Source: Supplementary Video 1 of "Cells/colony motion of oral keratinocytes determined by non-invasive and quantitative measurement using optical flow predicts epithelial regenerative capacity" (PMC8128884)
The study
The authors grow human oral mucosa keratinocytes, from patient tissue, as a flat monolayer. They film first-passage (p1) cells without labels and use an optical flow algorithm to calculate motion speed, to test whether it can serve as a non-invasive quality check before the cells are used to make tissue-engineered oral mucosa.

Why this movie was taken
It is the 5×PBS condition, one of two low-nutrition challenges. At about 50% confluency the complete EpiLife medium was replaced with medium diluted 1:5 with D-PBS; the cells were fed with this every 2 days and filmed 3 days later. Single panel: grey phase-contrast image (×4 objective), with displacement vectors from optical flow drawn over it, apparently the blue marks. The vectors show apparent movement of brightness between consecutive images; they are not a stain. The protocol is one image every 8 min for 4 h (31 images); this file has 30 frames and no printed clock. Scale bar 100 µm. The pale margin lies outside the image.

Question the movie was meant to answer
How do p1 keratinocytes and their colonies move when grown in diluted medium, compared with the standard protocol?

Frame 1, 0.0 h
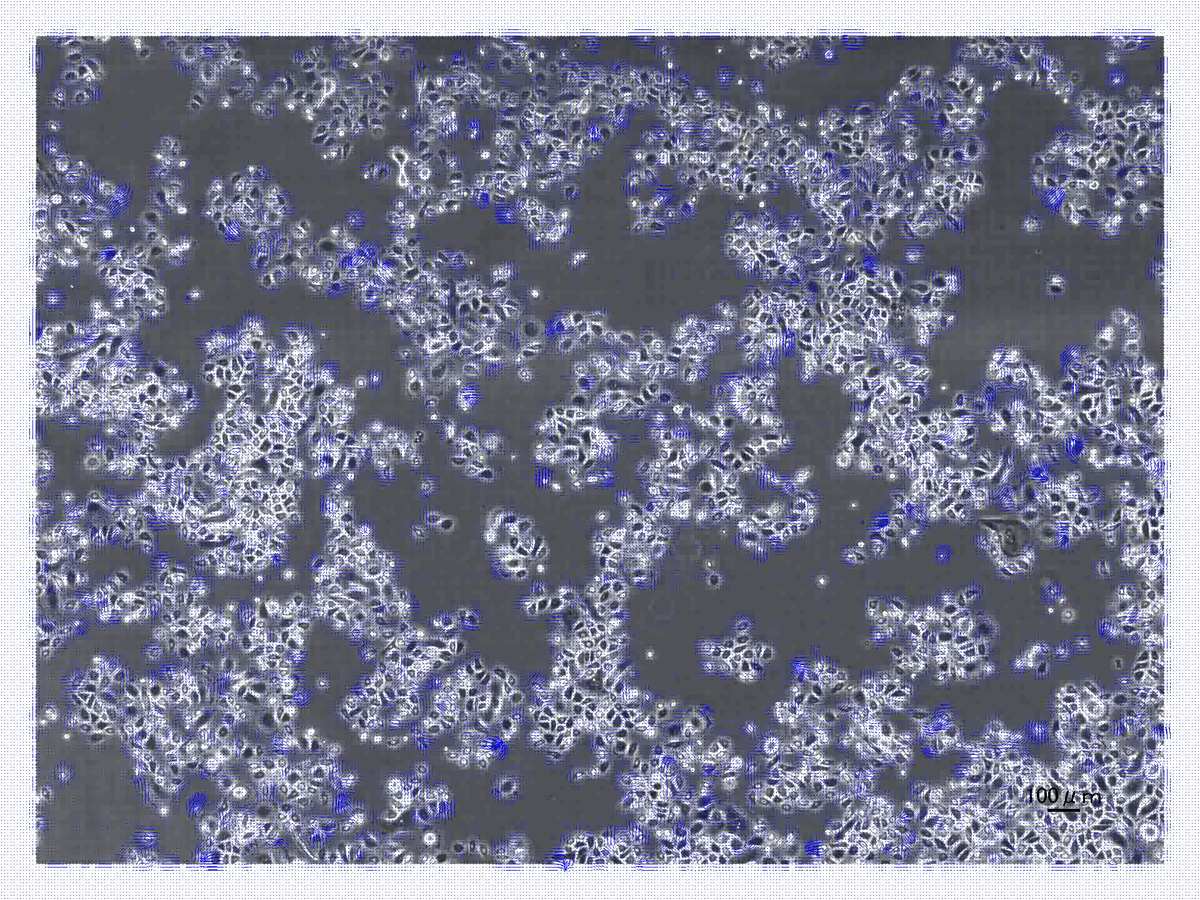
Human oral keratinocytes grow here as a single-layered epithelium on plastic. In such cells, actin-driven lamellipodia and integrin adhesions provide traction, while E-cadherin junctions and desmosomes bind neighbours into colonies. EGF-type signals in the medium and low calcium normally favour crawling and division over stratification. Diluting EpiLife 1:5 with D-PBS cuts growth factors, amino acids and glucose together, and may also shift calcium, so any change in motility cannot be pinned on a single nutrient. The experiment asks whether these cells still move after three days of this, and optical flow provides the readout.

At this point the culture is alive but unclosed: compact, small polygonal cells form branching colonies and islands, leaving broad cell-free spaces that still offer room to migrate. Few cells stand alone. Scattered bright, round cells could be dividing, loosely attached or dying; a still frame cannot separate these. One very large, flat cell beside a colony on the right is probably differentiated or senescent.

The longest vectors cluster at colony margins, in small groups and around some single cells, whereas packed interiors mostly carry short ones, suggesting that free edges permit movement while neighbours restrain it. Whether this is slower than in full medium needs the control movie.

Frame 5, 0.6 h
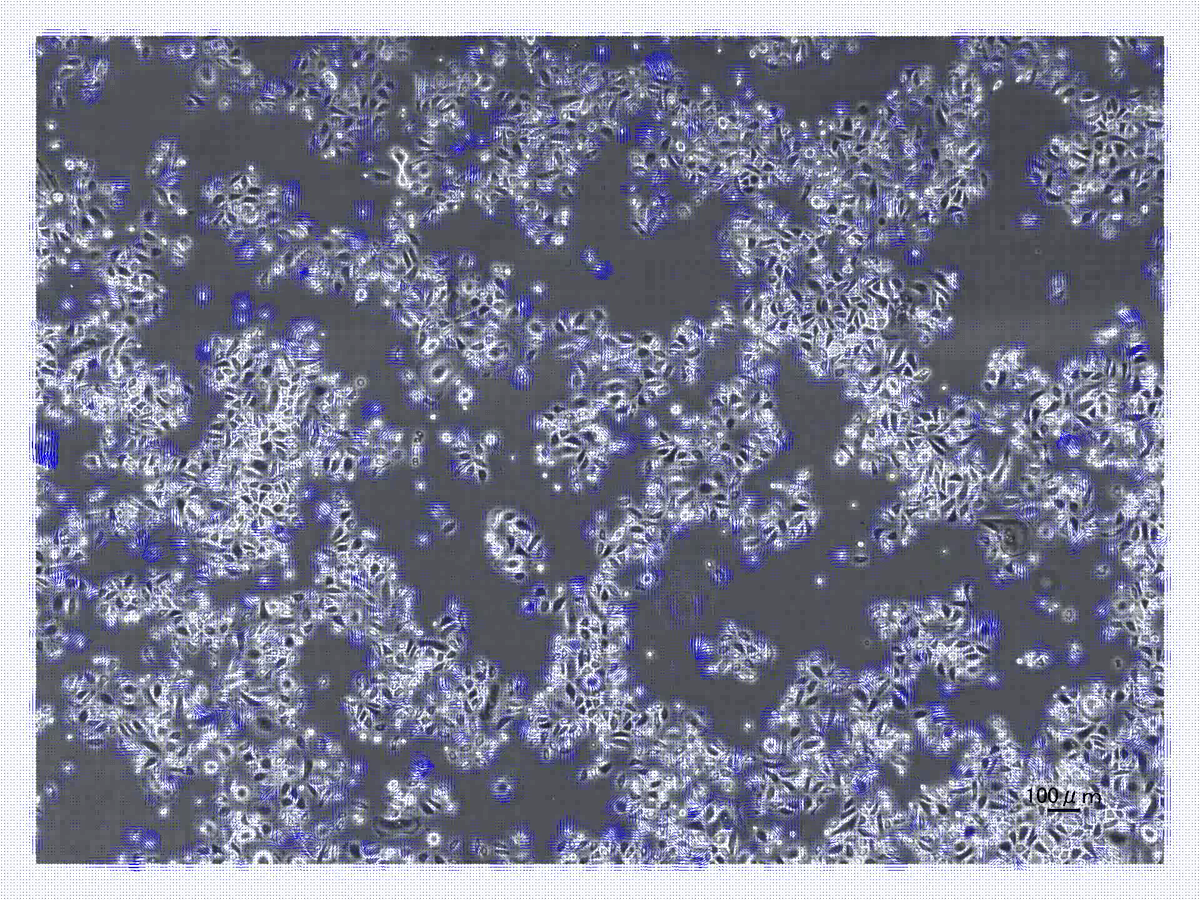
After three days in diluted medium, the keratinocytes still remodel actively, but over about half an hour this is mostly local shuffling with only slight advance of colony edges. The branching layout and the large gaps persist, yet cell-free space shrinks by about 5%, as margin cells probably spread or creep outward. In the dense colony on the left, many cells that looked evenly polygonal now look narrower and more angular, probably through actomyosin tension and shape exchange between junction-linked neighbours, although a slight focus shift could exaggerate this.

Long vectors appear briefly along colony edges, around isolated cells and at times within packed areas, then fade as others arise elsewhere. This suggests intermittent, poorly coordinated movement, and shows that packed interiors are not simply held still. In the upper-central gap, a lone cell has started to travel and is just parting from a bright body that shifted along with it. Some strong vectors around lone round cells may reflect passive drift of loosely attached or dead cells, which optical flow cannot distinguish from crawling. The very large flat cell stays in place.

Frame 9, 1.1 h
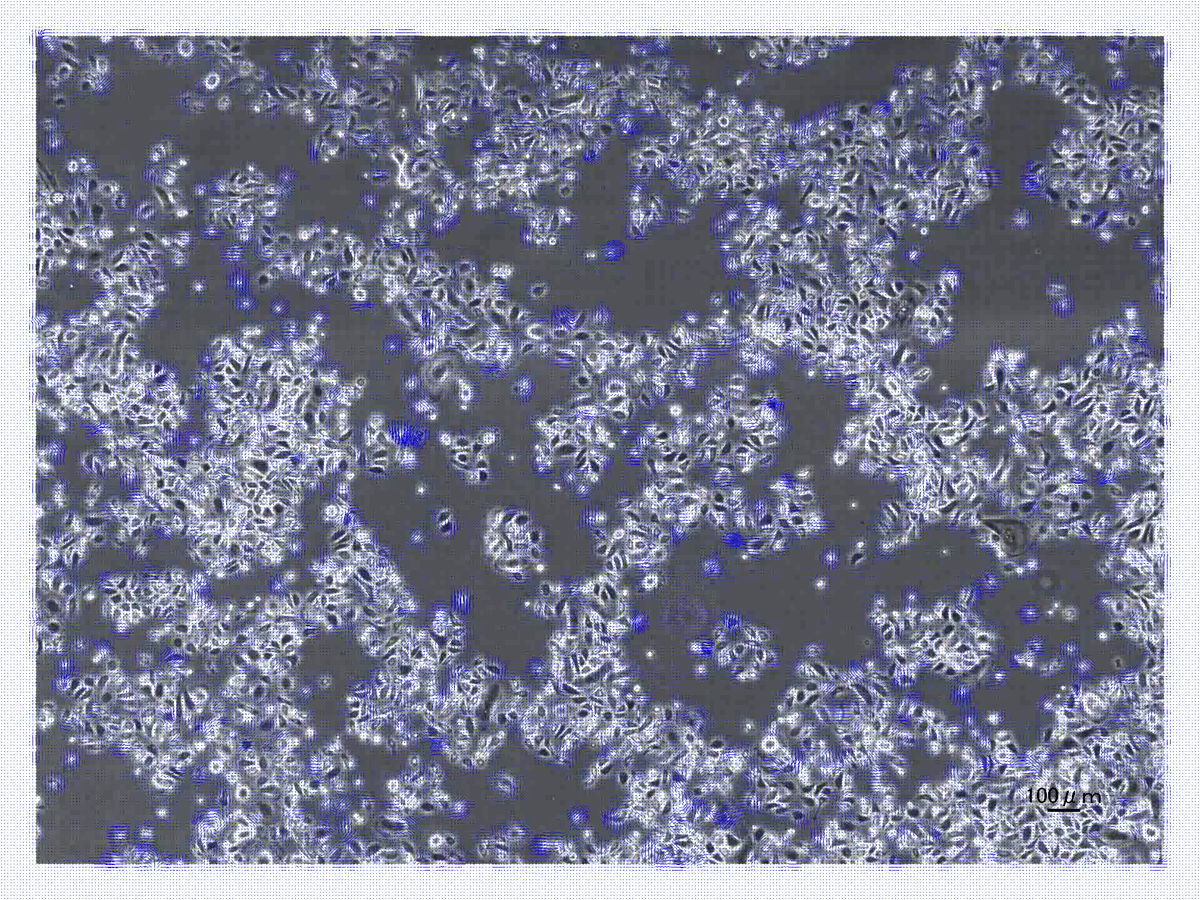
Individual keratinocytes are crawling through the gaps while colony edges close in only locally. In the large upper-central gap, one isolated cell left a small bright body behind and advanced steadily by about 65 µm, roughly two cell widths, in half an hour. Because the body stayed still once they had parted, bulk fluid drift is unlikely. This makes true crawling, probably lamellipodial, the better reading for this cell than passive drift.

Beside the dense left colony, a strongly vectored spot came down onto the arm at the right margin, ran along its upper edge and reached its tip, facing a small satellite cluster. One fast cell hugging the edge fits this better than several moving in turn, though its steps are long enough to leave some doubt.

On the colony's left side, cells from both banks narrowed a cell-free notch, whose open area fell by about 40%; elsewhere the border barely advanced while interior cells kept changing shape. Motility machinery therefore still works after three days in diluted medium. Junctional cohesion and cells pulling in different directions probably keep most of this activity from becoming collective spreading. Whether the diluted medium contributes cannot be judged without the control.

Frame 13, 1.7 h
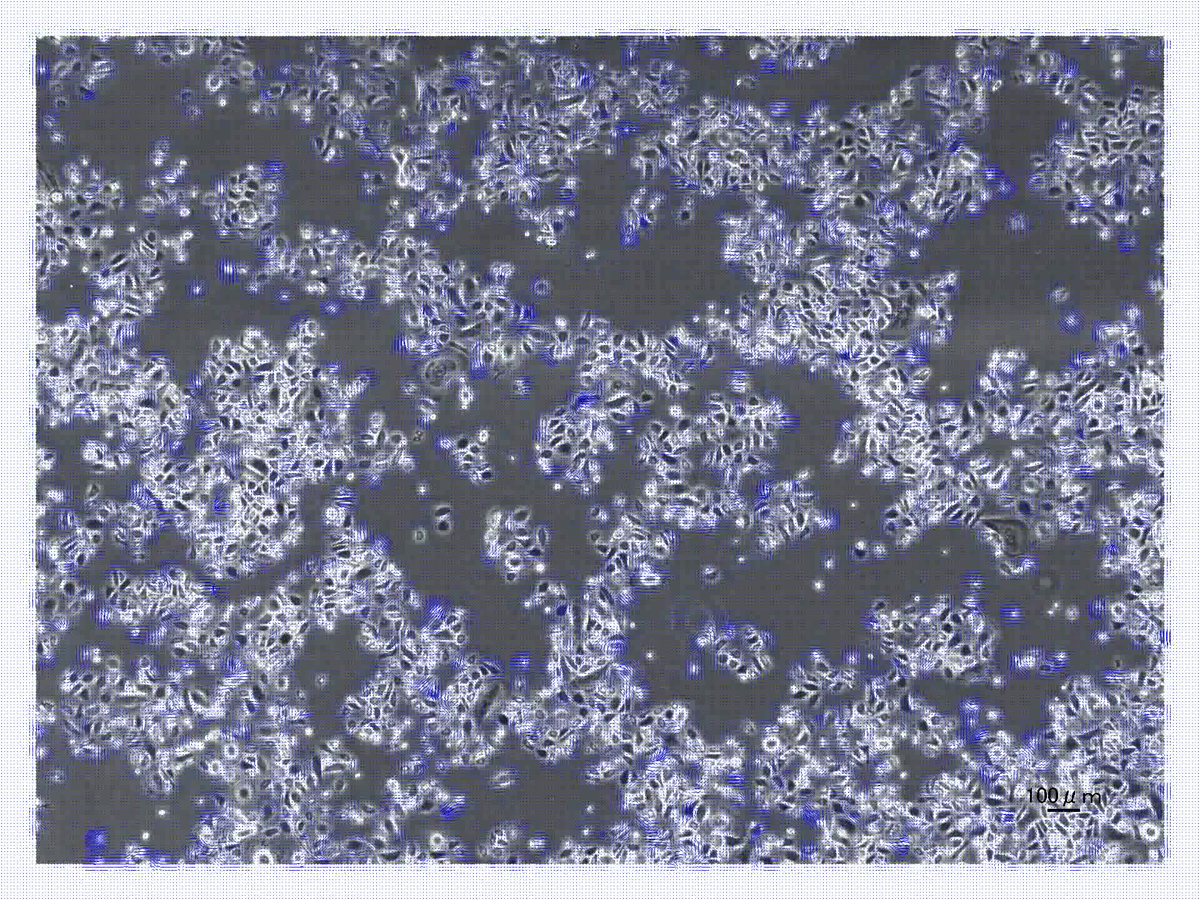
The keratinocytes stay motile, but their fastest movements come in short bursts that end on contact with other cells. At the dense left colony's right margin, the fast edge cell appears to have settled at the tip of the arm and its vectors have died away; a gap to the satellite cluster remains. On the colony's left side, the notch has stopped narrowing at about half its opening area, without sealing.

The isolated crawler has crossed the upper-central gap and now lies against the lower edge of the small group there, about 130 µm from where it was at 0.6 h, a rate near 120 µm/h. It probably arrived by lamellipodial crawling, and cadherin contacts may now hold it, though neither is visible here.

Around the small island in the lower-central gap, motion first concentrated at its top and left. A cell beside it then came to lie against its upper-left margin, forming a looser arm.

A second very large cell, at the upper end of the gap beside the left colony, has lost its bright halo and lies as a broad thin disc, so it has probably flattened in place.

Several lone cells still carry vectors yet hardly change place, consistent with shape change or wobble. Flow speed therefore overstates net migration.

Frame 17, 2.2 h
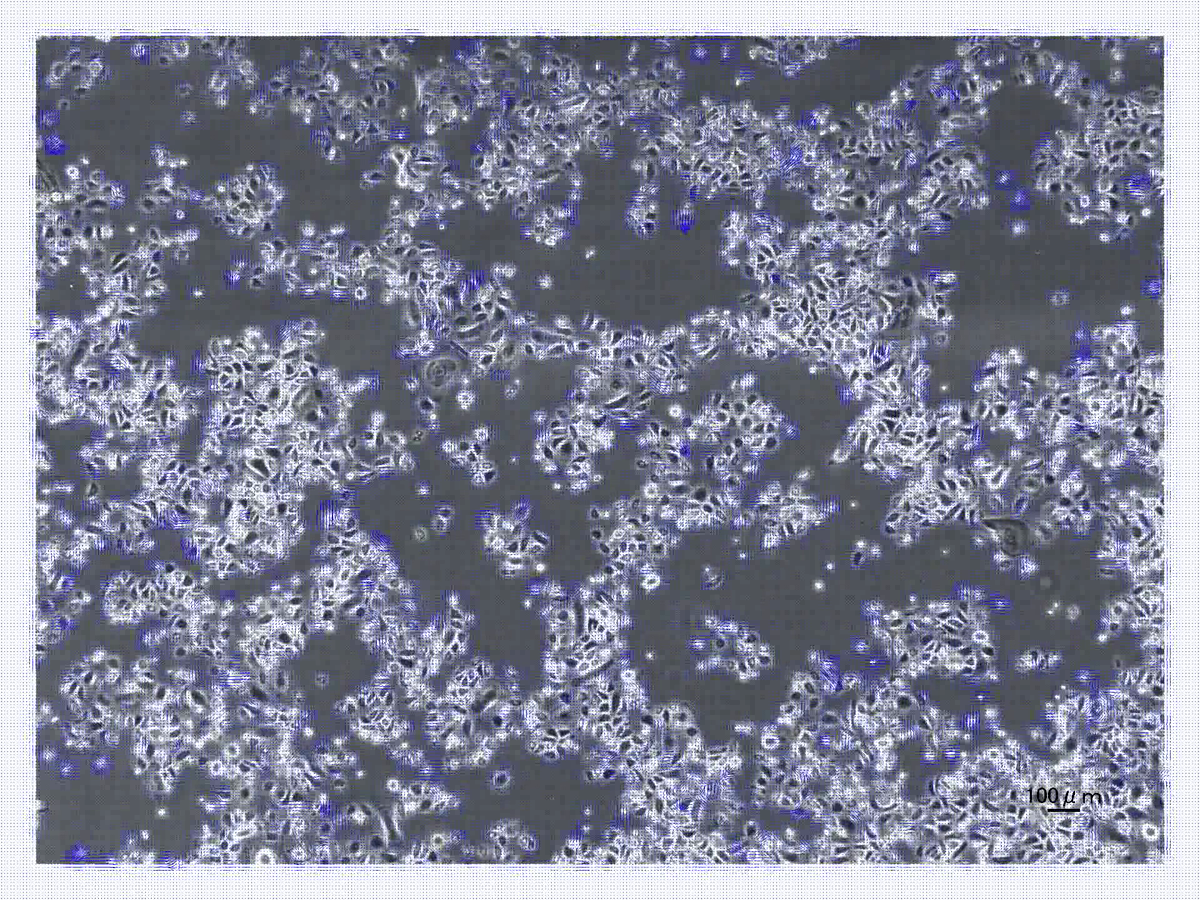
The keratinocytes keep exchanging positions within colonies without closing the spaces between them; two hours in, the branching layout is still recognisable. The whole field has also grown calmer: typical apparent motion is about a fifth lower than in the first hour, and the early shrinkage of the gaps has stopped. Settling after the start of filming or a reduced drive to migrate could both explain this.

At the right-hand island below the very large flat cell, activity shifts around the edge. Cells at its top stay mobile and lie closer to the margin, then strong vectors appear in the narrow neck facing the colony below. Cells on both sides are probably extending protrusions there and nearly or actually touch, but a lasting junction is not resolved.

A cell at that island's right margin has just become round and bright. This could be mitotic rounding, with loosened adhesions and a stiffened cortex, or detachment; only later division or loss would decide.

The small cluster to the right of this island has lost most of its vectors without dispersing, so its burst has ended. The large flat cell still holds its position while its smaller neighbours rearrange, which fits strong spreading and low motility, though not senescence specifically.

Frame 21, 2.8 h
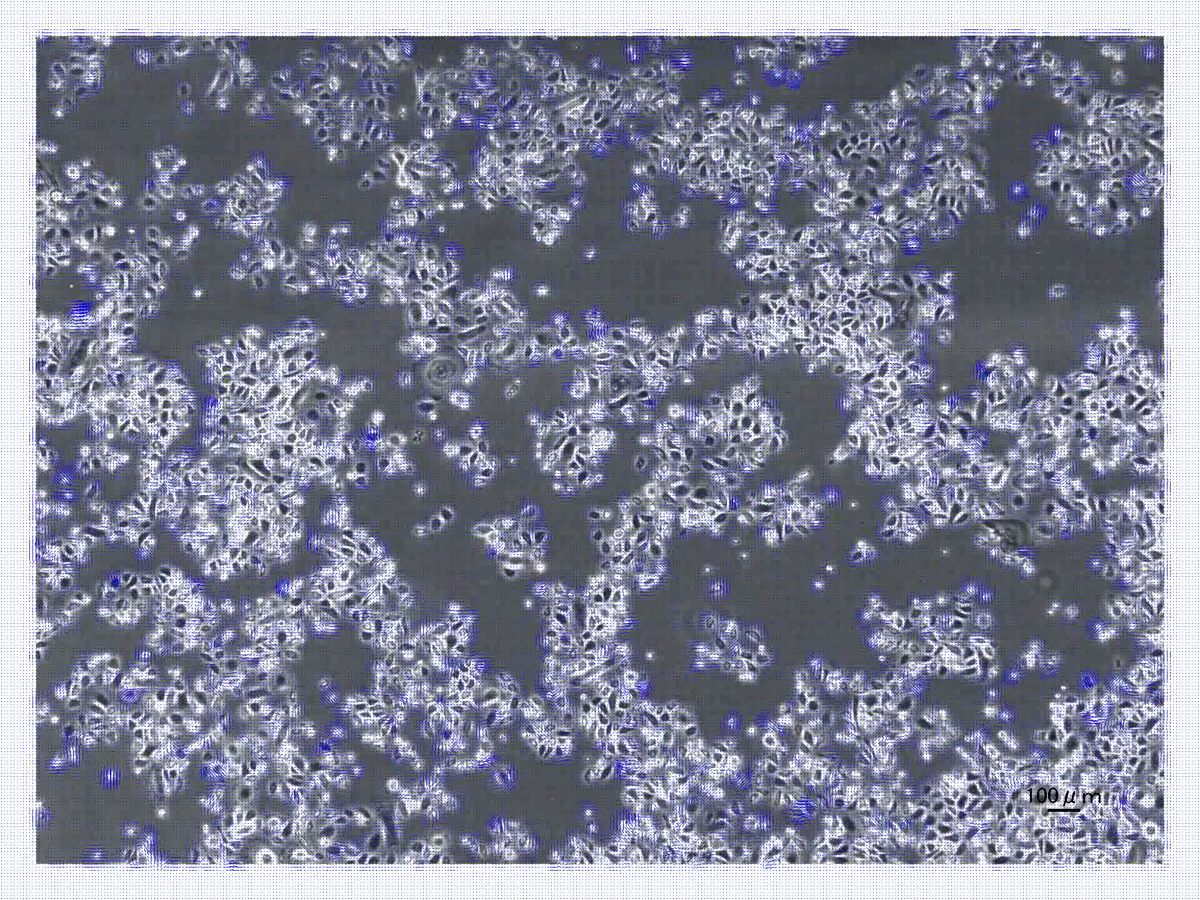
The keratinocytes keep trading contacts in small numbers, with losses probably offsetting gains, so the spaces stay open. At the dense left colony's right margin, the arm that reached into the gap has loosened: its elongated cells shift, and a strong burst of vectors appears there late as its link to the colony seems to thin. This could be junctions yielding to outward traction. In the small enclosed gap below that colony, the lone round cell stays where it was, while a cell from the lower rim reaches up toward it.

At the right-hand island, the cell that rounded has already lost its bright ring, within about 15 minutes, and lies stretched along the margin without a visible daughter. That is brief for a mitosis, so transient contraction and re-spreading is more likely than division. A row of flat cells now fills the neck between this island and the colony below, so the two have probably joined.

In the open gap beside the left colony, three small cells that have stayed close together since the start slowly pivot around one another, two of them in contact. They stay cohesive without travelling.

A second very large, flat cell, at the upper end of this gap, stays put while small cells shift around it, strengthening the link between extensive spreading and low motility.

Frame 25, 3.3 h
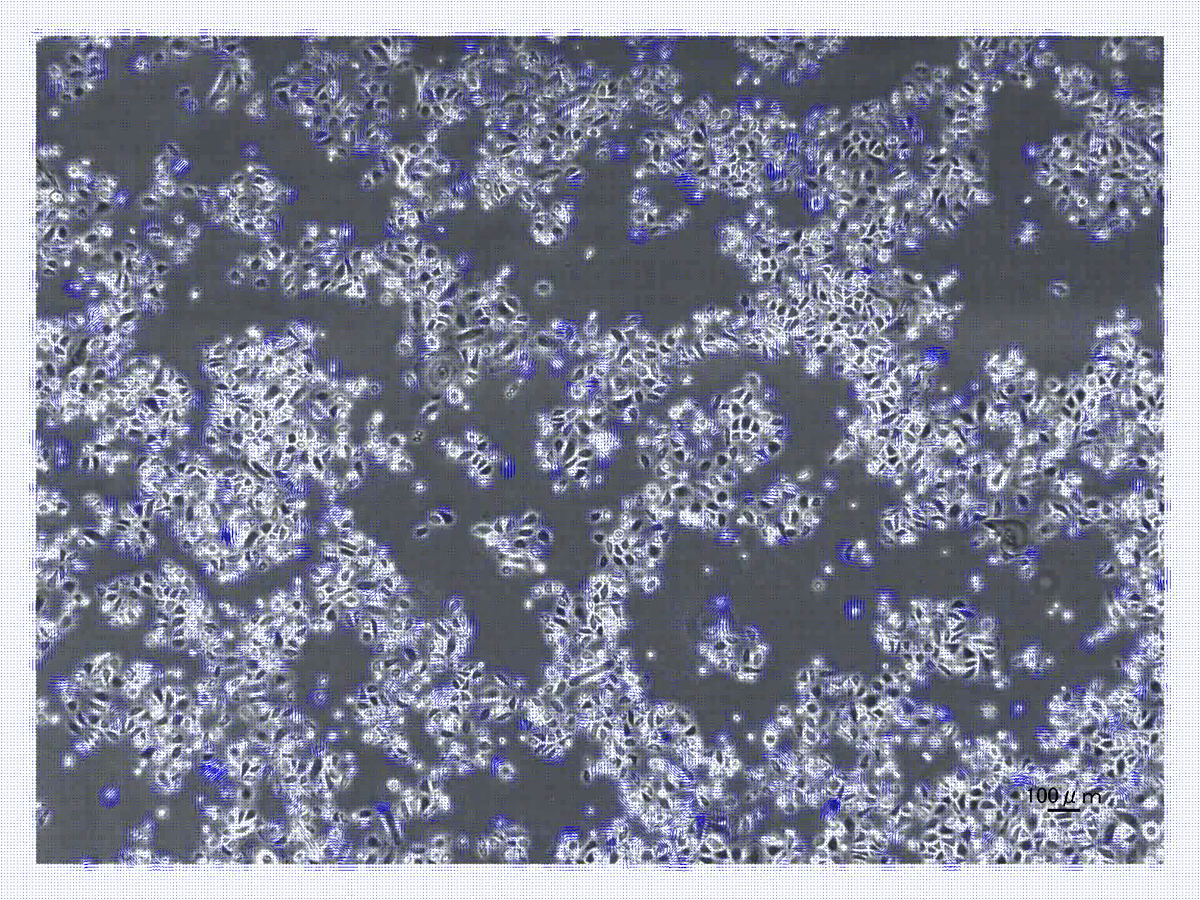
Colony edges in this nutrient-diluted sheet are shedding single cells as well as holding them, rather than spreading as a front. At the right-hand island below the very large flat cell, a cell at the left margin parted from its neighbours and moved about 45 µm away into the open gap, with strong vectors throughout. It probably broke its junctions and crawled off, though its round shape leaves loose attachment possible; slight retraction of the island edge may have helped widen the space.

Two small cells at the island's top also came away from the margin. They now stand in the gap, overlapping as one bright spot, between the island and the colony beside the large flat cell. The cell that had rounded at the right margin stays a single, elongated cell and stretches outward, so division is not supported.

In the lower-central gap, a cell just above the small island has come closer, and vectors now run between them, suggesting contact is forming. The three small cells beside the left colony keep pivoting around one another. The dense left colony's arm has quietened without clearly breaking away.

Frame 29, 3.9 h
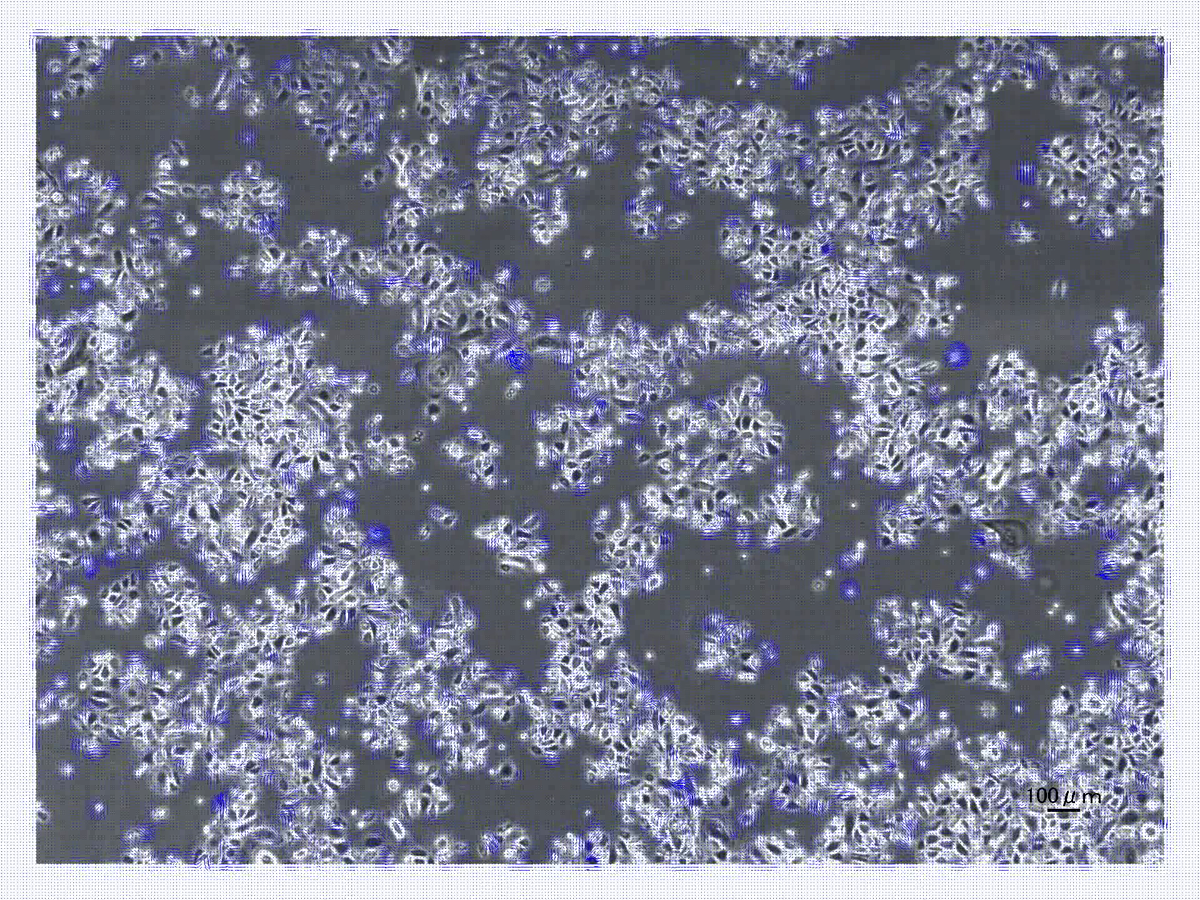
Keratinocytes are still joining and leaving colonies as the recording nears its end, so migration persists with little net spreading. In the lower-central gap, the cell above the small island closes in steadily, about 110 µm since 2.8 h, and can no longer be told apart from its upper margin. This supports the contact I inferred earlier, probably lamellipodial crawling followed by cadherin adhesion, although a lasting junction is not shown.

Two round, strongly vectored single cells also make real net progress, at roughly 100-125 µm/h. One moves steadily away from the colony edge into the upper right gap; the other, the cell that left the right-hand island, moves toward a small group near a fixed bright body. Their different directions argue against bulk drift. The two cells that came off the top of this island have separated again and now string across the gap toward the colony beside the large flat cell, with the outer one close to its edge, an incomplete bridge made by single cells.

In the packed lower-right colony, a burst of motion rises and fades with little border advance. The very large flat cell still holds its place. The main gaps remain open after nearly four hours, but whether dilution slowed these cells still requires the control.

